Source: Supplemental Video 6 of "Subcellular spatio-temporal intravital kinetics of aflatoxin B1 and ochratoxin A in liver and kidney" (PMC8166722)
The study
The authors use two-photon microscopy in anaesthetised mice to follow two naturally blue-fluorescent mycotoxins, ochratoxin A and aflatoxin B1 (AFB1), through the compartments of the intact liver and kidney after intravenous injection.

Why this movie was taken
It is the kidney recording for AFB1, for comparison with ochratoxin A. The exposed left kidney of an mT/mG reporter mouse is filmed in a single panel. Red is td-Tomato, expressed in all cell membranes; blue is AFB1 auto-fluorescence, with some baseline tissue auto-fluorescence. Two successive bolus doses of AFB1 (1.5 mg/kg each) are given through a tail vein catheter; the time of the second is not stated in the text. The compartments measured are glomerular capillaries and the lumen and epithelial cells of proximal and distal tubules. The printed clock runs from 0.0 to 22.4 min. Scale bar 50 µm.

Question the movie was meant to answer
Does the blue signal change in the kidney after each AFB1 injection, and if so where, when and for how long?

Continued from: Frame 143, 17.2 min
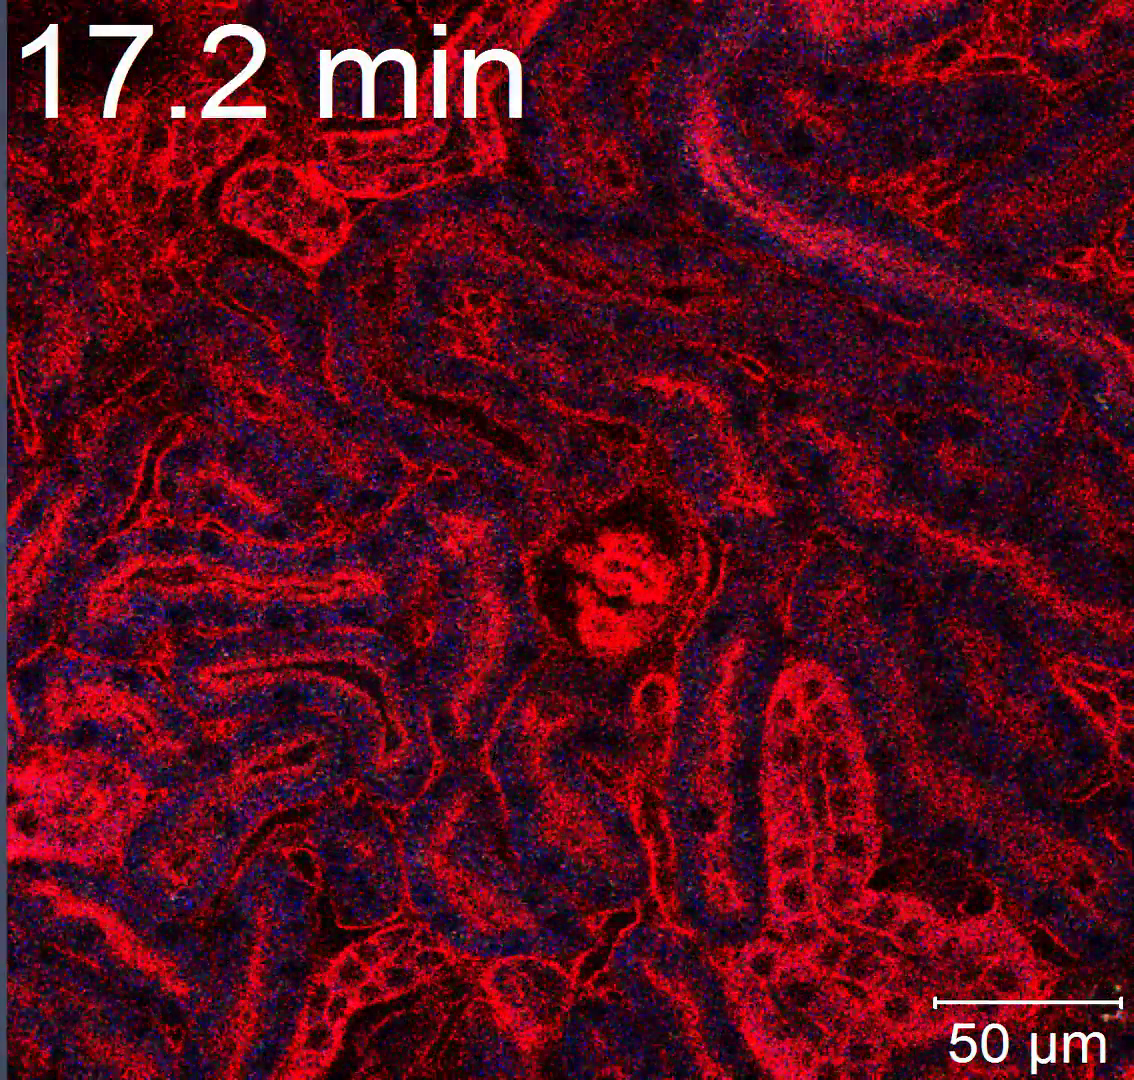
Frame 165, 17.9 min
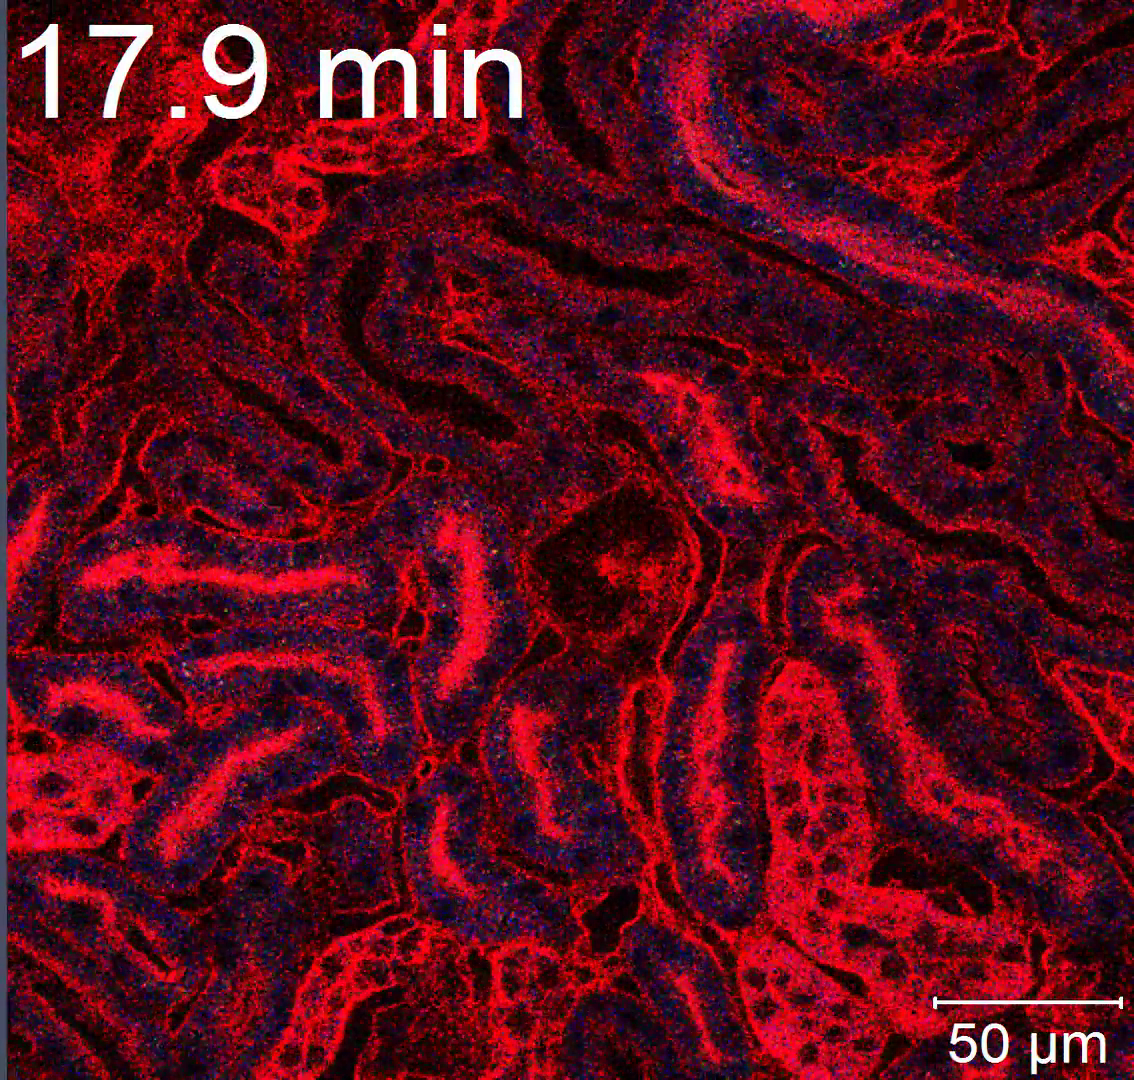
Some proximal tubules are refilling, so filtration is probably starting to recover from its second drop. Lumens stay closed until about 17.8 min. By 17.9 min the early proximal tubule has a wide, dark lumen again, and the long tubule right of the glomerulus has opened, while td-Tomato brush borders still fill most tubules left of and below it. The order and delay match the first recovery, about 0.8 min after the jolt. The tuft again drops out of the plane at the same step, so depth could exaggerate the opening.

The proximal cells' blue-channel signal peaks near 17.3 min, about 1.7 times baseline left of the glomerulus and double in the early proximal tubule, then falls by 17.5 min. As the cell bodies fade, the closed brush borders do not: they hold the level they reached at 17.3 min, so by 17.9 min the closed tubules look evenly filled from wall to centre. At nearly the same glomerular section, 17.3 and 17.7 min show this shift. A move of AFB1 or a metabolite from the cells toward the lumen would explain it; mitochondrial NAD(P)H would not be expected to collect over brush border.

Distal or collecting cells rise late and slightly, as before. Capillaries, Bowman's space and the reopened lumens show no clear signal.

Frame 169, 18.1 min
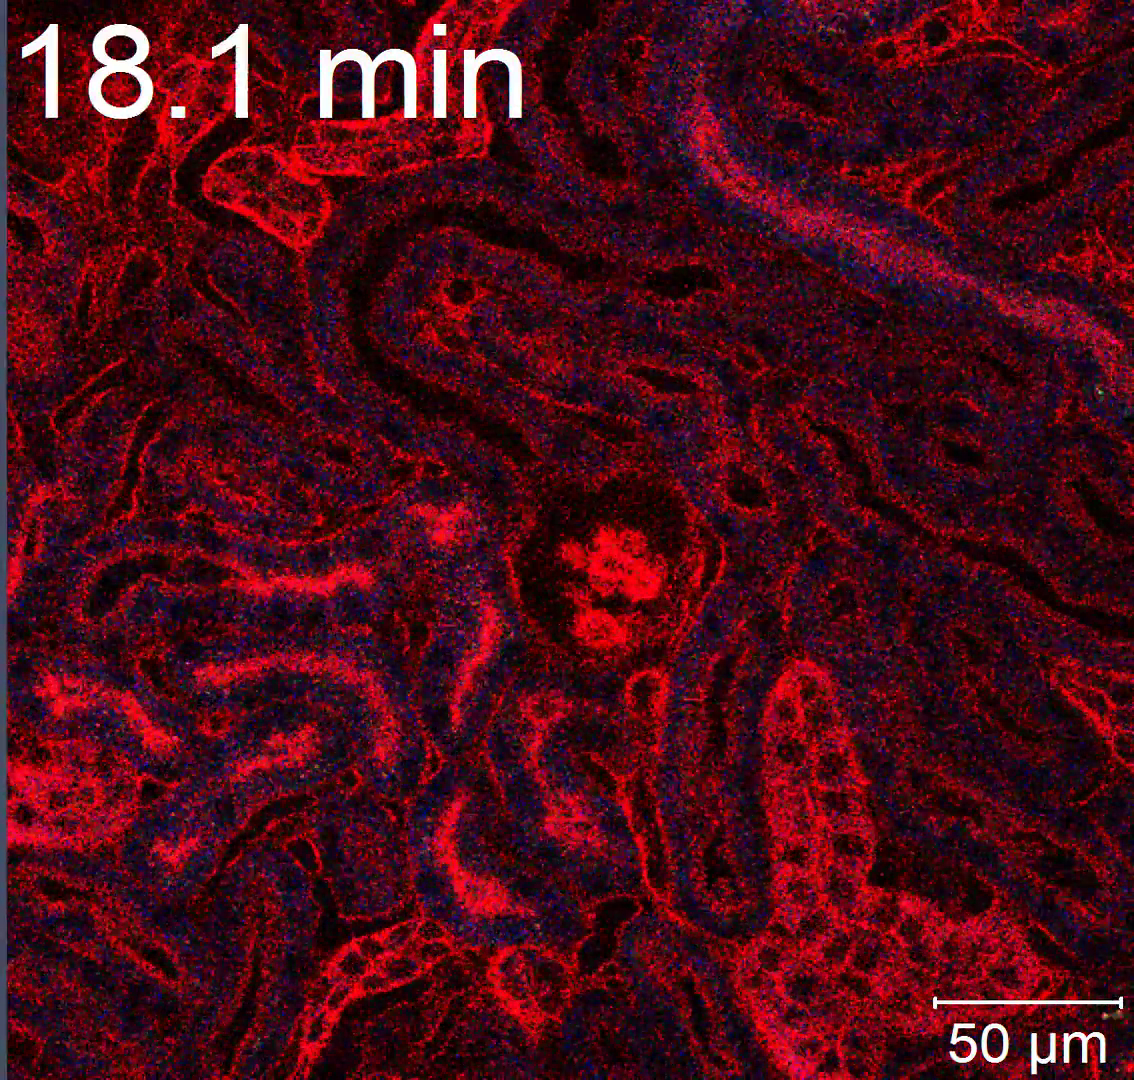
The proximal tubules are continuing to refill in a wave, so filtration is probably still recovering. The looped tubule between the vessel below the glomerulus and the td-Tomato-rich distal or collecting segment goes from joined brush borders to a dark lumen within seconds at about 18.0 min, and the small profile beside the glomerulus opens at the same step. The tuft then briefly returns almost to its 17.9 min section while the looped tubule stays open, so depth alone cannot explain this.

By 18.1 min the long tubule left of the glomerulus is opening at its far end, while most of its neighbours stay closed. The lag could mean later segments or slower nephrons, as after the first jolt. Such abrupt opening suggests fluid arriving under pressure from upstream.

Blue-channel signal drops back to about its pre-jolt level in the proximal cells by 18.1 min, and in the distal or collecting cells too. The second gain therefore lasted about a minute. It ends as the lumens refill, so the returning filtrate and blood may be carrying AFB1 away, or restored perfusion may be letting NAD(P)H fall. Closed brush borders left of the glomerulus still hold slightly more signal than before the jolt. Bowman's space and the new lumens remain dark.

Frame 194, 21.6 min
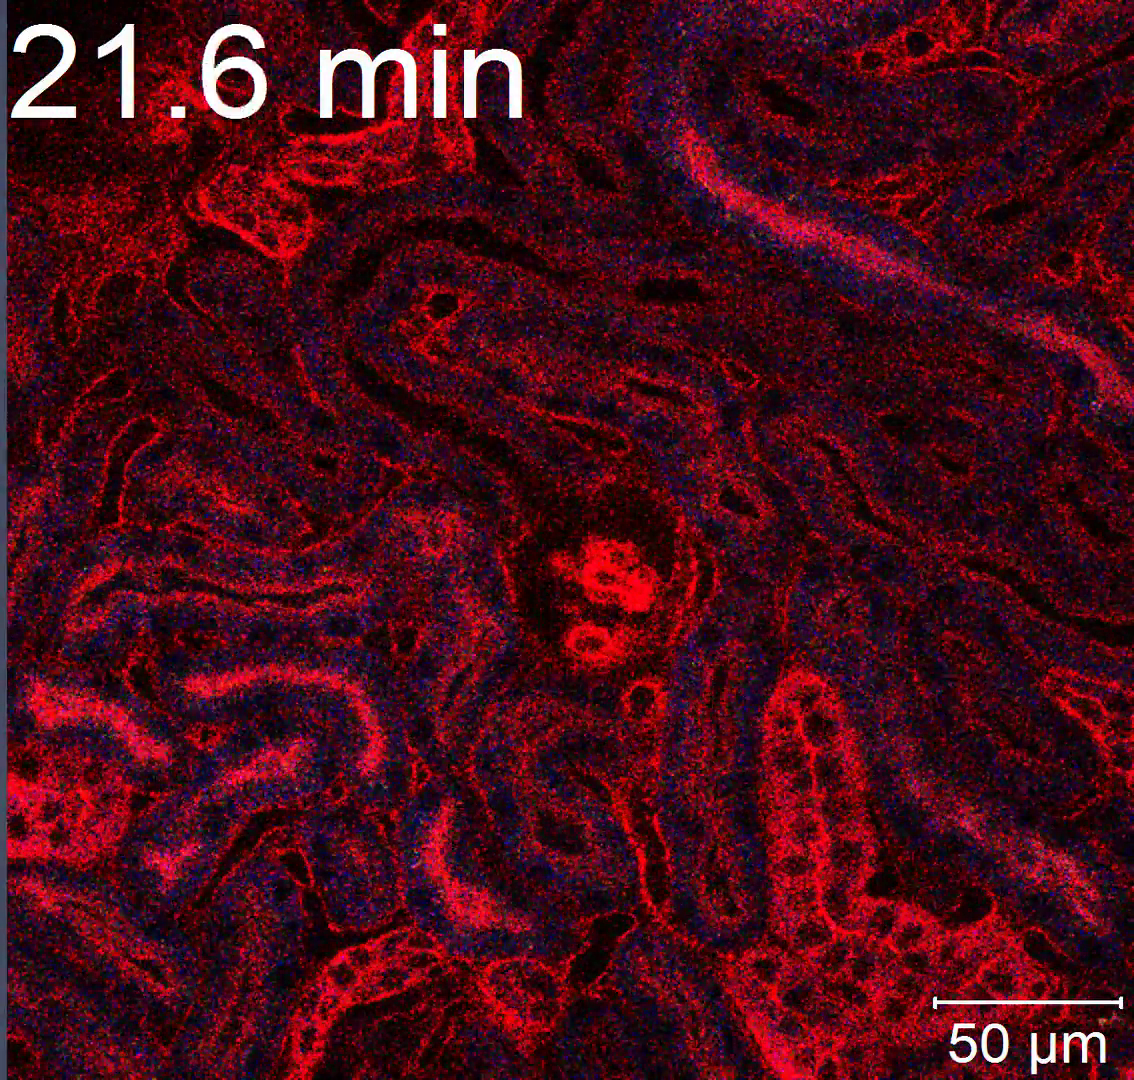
Refilling stalls and partly reverses, so filtration has probably recovered only in some nephrons. By 18.2 min, the long tubule left of the glomerulus and the loop below it have dark lumens, and a neighbouring closed tubule shows a thin slit. The curved tubule to their left loosens its joined brush borders near 18.7 min, then they press together again by 20.2 min. Between 19.4 and 20.9 min, brush borders also meet in a tubule at lower left and in one beyond the td-Tomato-rich distal or collecting segment.

The tuft's section at 21.6 min resembles that at 18.1 min, so depth alone is an unlikely cause. The early proximal tubule stays open, so this glomerulus probably still filters. After the first jolt most tubules had reopened within 2.5 min; here several remain closed after 4.6 min, perhaps from uneven perfusion or a cumulative effect of dosing.

A slower blue-channel change now appears on the luminal side. From about 18.6 to 21.6 min the signal over brush borders left of the glomerulus climbs by about a third, while the cell bodies stay near baseline. Stagnant lumens holding AFB1 or a metabolite would fit; brush border packing together as lumens close could also contribute. Capillaries, Bowman's space and open lumens stay dark.

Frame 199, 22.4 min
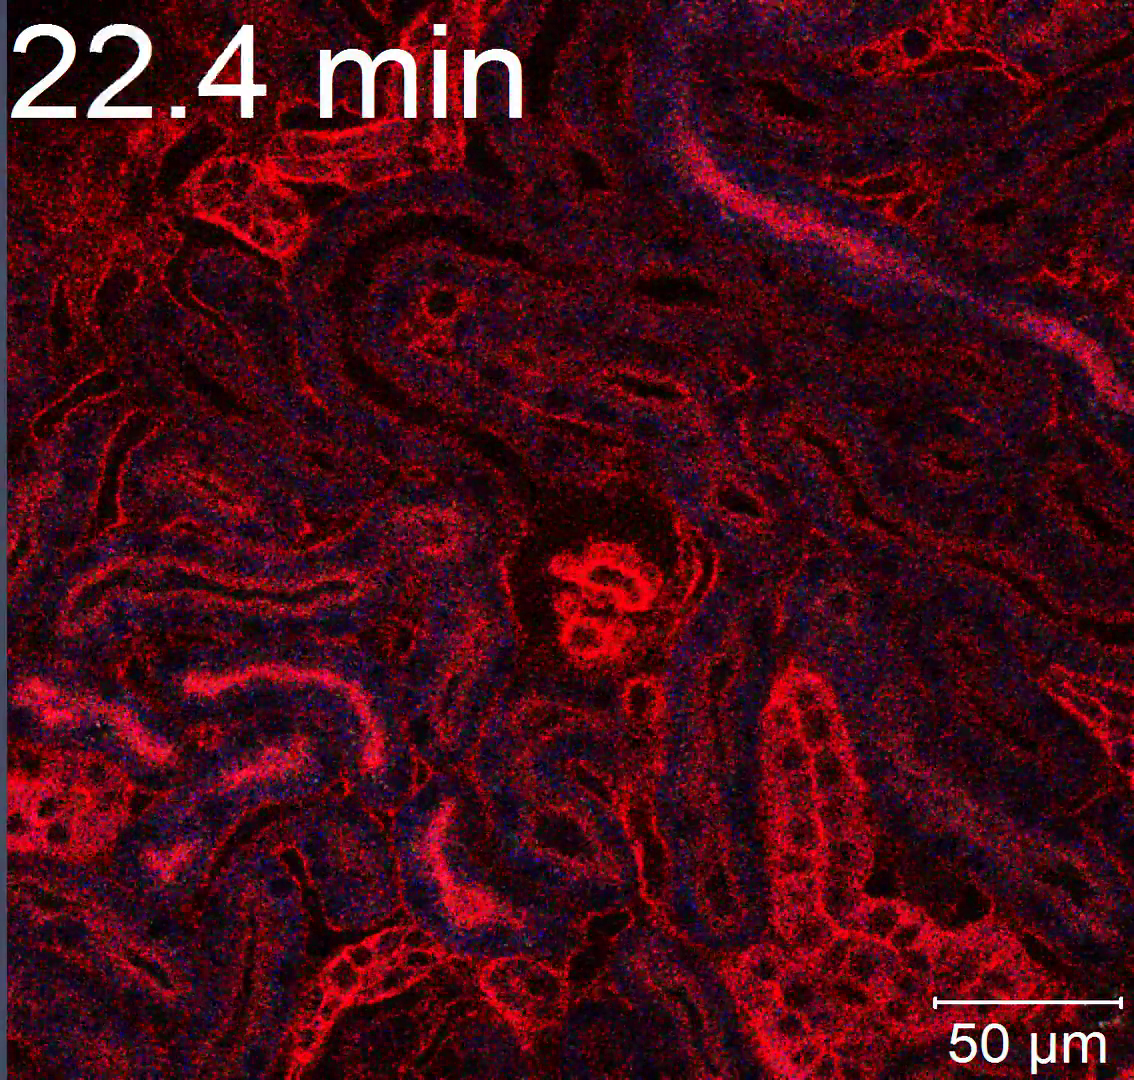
The kidney ends with its nephrons still divided, so filtration has probably recovered only in part after the second jolt. The early proximal tubule keeps its open path from Bowman's space and the long tubule left of the glomerulus stays open. The curved tubules below that one and the tubule at upper right keep their brush borders pressed together.

The tubule beyond the td-Tomato-rich distal or collecting segment loses much of its dense central brush-border signal after 21.7 min. The loss persists when the tuft briefly regains nearly its earlier section, so the closure noted at 21.6 min may be easing there, though local drift remains possible.

Blue-channel signal is back near baseline in proximal and distal cell bodies but remains raised over the closed brush borders, about half above its level before the second jolt. Together with the brief cell-body gains after each presumed injection, this suggests that AFB1 entered proximal cells for a minute or two and that a little of it, or of a metabolite, lingers in lumens that no longer drain. With no clear pulse in Bowman's space, entry from the blood side is favoured but not proved. Neither the tubular closures nor the whole of the signal gain can be assigned to AFB1 without a vehicle control.

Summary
The glomerulus filters plasma into Bowman's space, and proximal tubule cells reabsorb the filtrate across brush borders rich in td-Tomato. An open, dark lumen therefore reflects a balance between inflow and reabsorption. At 0.0 min most proximal lumens were open. The organ was jolted at about 0.2 min; within seconds the lumens narrowed until brush borders met, while glomerular loops and vessels stayed open. A drop in filtration with continuing reabsorption is the likely cause, though neither was measured. As the lumens closed, proximal cells gained blue fluorescence.

From about 1.0 min, the tubule joined to this glomerulus refilled among the first, most others followed by 2.0–2.7 min, and the epithelial signal returned to baseline. The nephrons stayed steady until a second jolt at 17.0 min, when closure and the signal gain both recurred. Reopening began near 17.9 min but stayed incomplete at 22.4 min. The jolts probably mark the two injections: frames were taken every 2 s around them and every 10 s otherwise. No dose time is shown.

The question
Yes, the blue signal changes after each presumed injection, mainly and briefly in proximal tubule cells. It starts to rise at about 0.3 min, peaks at 0.4–0.5 min, stays high to about 0.9 min and is gone by about 2.0 min. The second rise starts at 17.1–17.2 min, peaks at 17.3 min and is gone from the cell bodies by about 18.1 min. Cell bodies reach about 1.6–1.7 times baseline left of the glomerulus, and epithelial signal in the early proximal tubule roughly doubles. Sections at matching depth before and during the rise differ clearly, and a tubule that was closed throughout also brightens, so neither focus nor lumen closure explains it. The dip at 0.6 min is probably a depth change. Distal or collecting cells rise less and later (peak near 0.9 min). Glomerular capillary interiors, Bowman's space and open lumens show no clear pulse. This does not exclude delivery by blood: in a liver movie of the same study that probably shows AFB1, hepatocytes fill while sinusoids stay much dimmer. AFB1 uptake is the likely explanation, but NAD(P)H is not excluded, because its fluorescence rises in kidney cortex deprived of oxygen (PMC11836542) and here filtration seems to fall at the same moment.

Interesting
1. The signal seems to move from cells toward the lumen. At 17.3 min cell bodies are about twice as bright as closed brush borders; by 17.7–17.9 min they have faded while the brush borders hold their level. Brush borders left of the glomerulus rise again from 18.6 to 22.4 min with cell bodies near baseline. Secretion of AFB1 or a metabolite into stagnant lumens would fit; confidence is moderate to low. Spectral or lifetime imaging with vehicle controls could identify the material.

2. Tubules closed twice, each time just after a jolt. I am confident of the closure and moderately confident of a filtration drop. Vehicle-only injections with blood pressure recording and a filtered dye would separate toxin, vehicle and handling effects, and would test the NAD(P)H alternative.

3. Recovery was uneven and poorer the second time. This could mean patchy perfusion, nephron differences or cumulative injury; confidence is moderate, from one field. Following dye-filled nephrons through repeated vehicle or AFB1 doses would test it. The upper-right tubule was already closed at 0.0 min, so it is not a failed recovery.

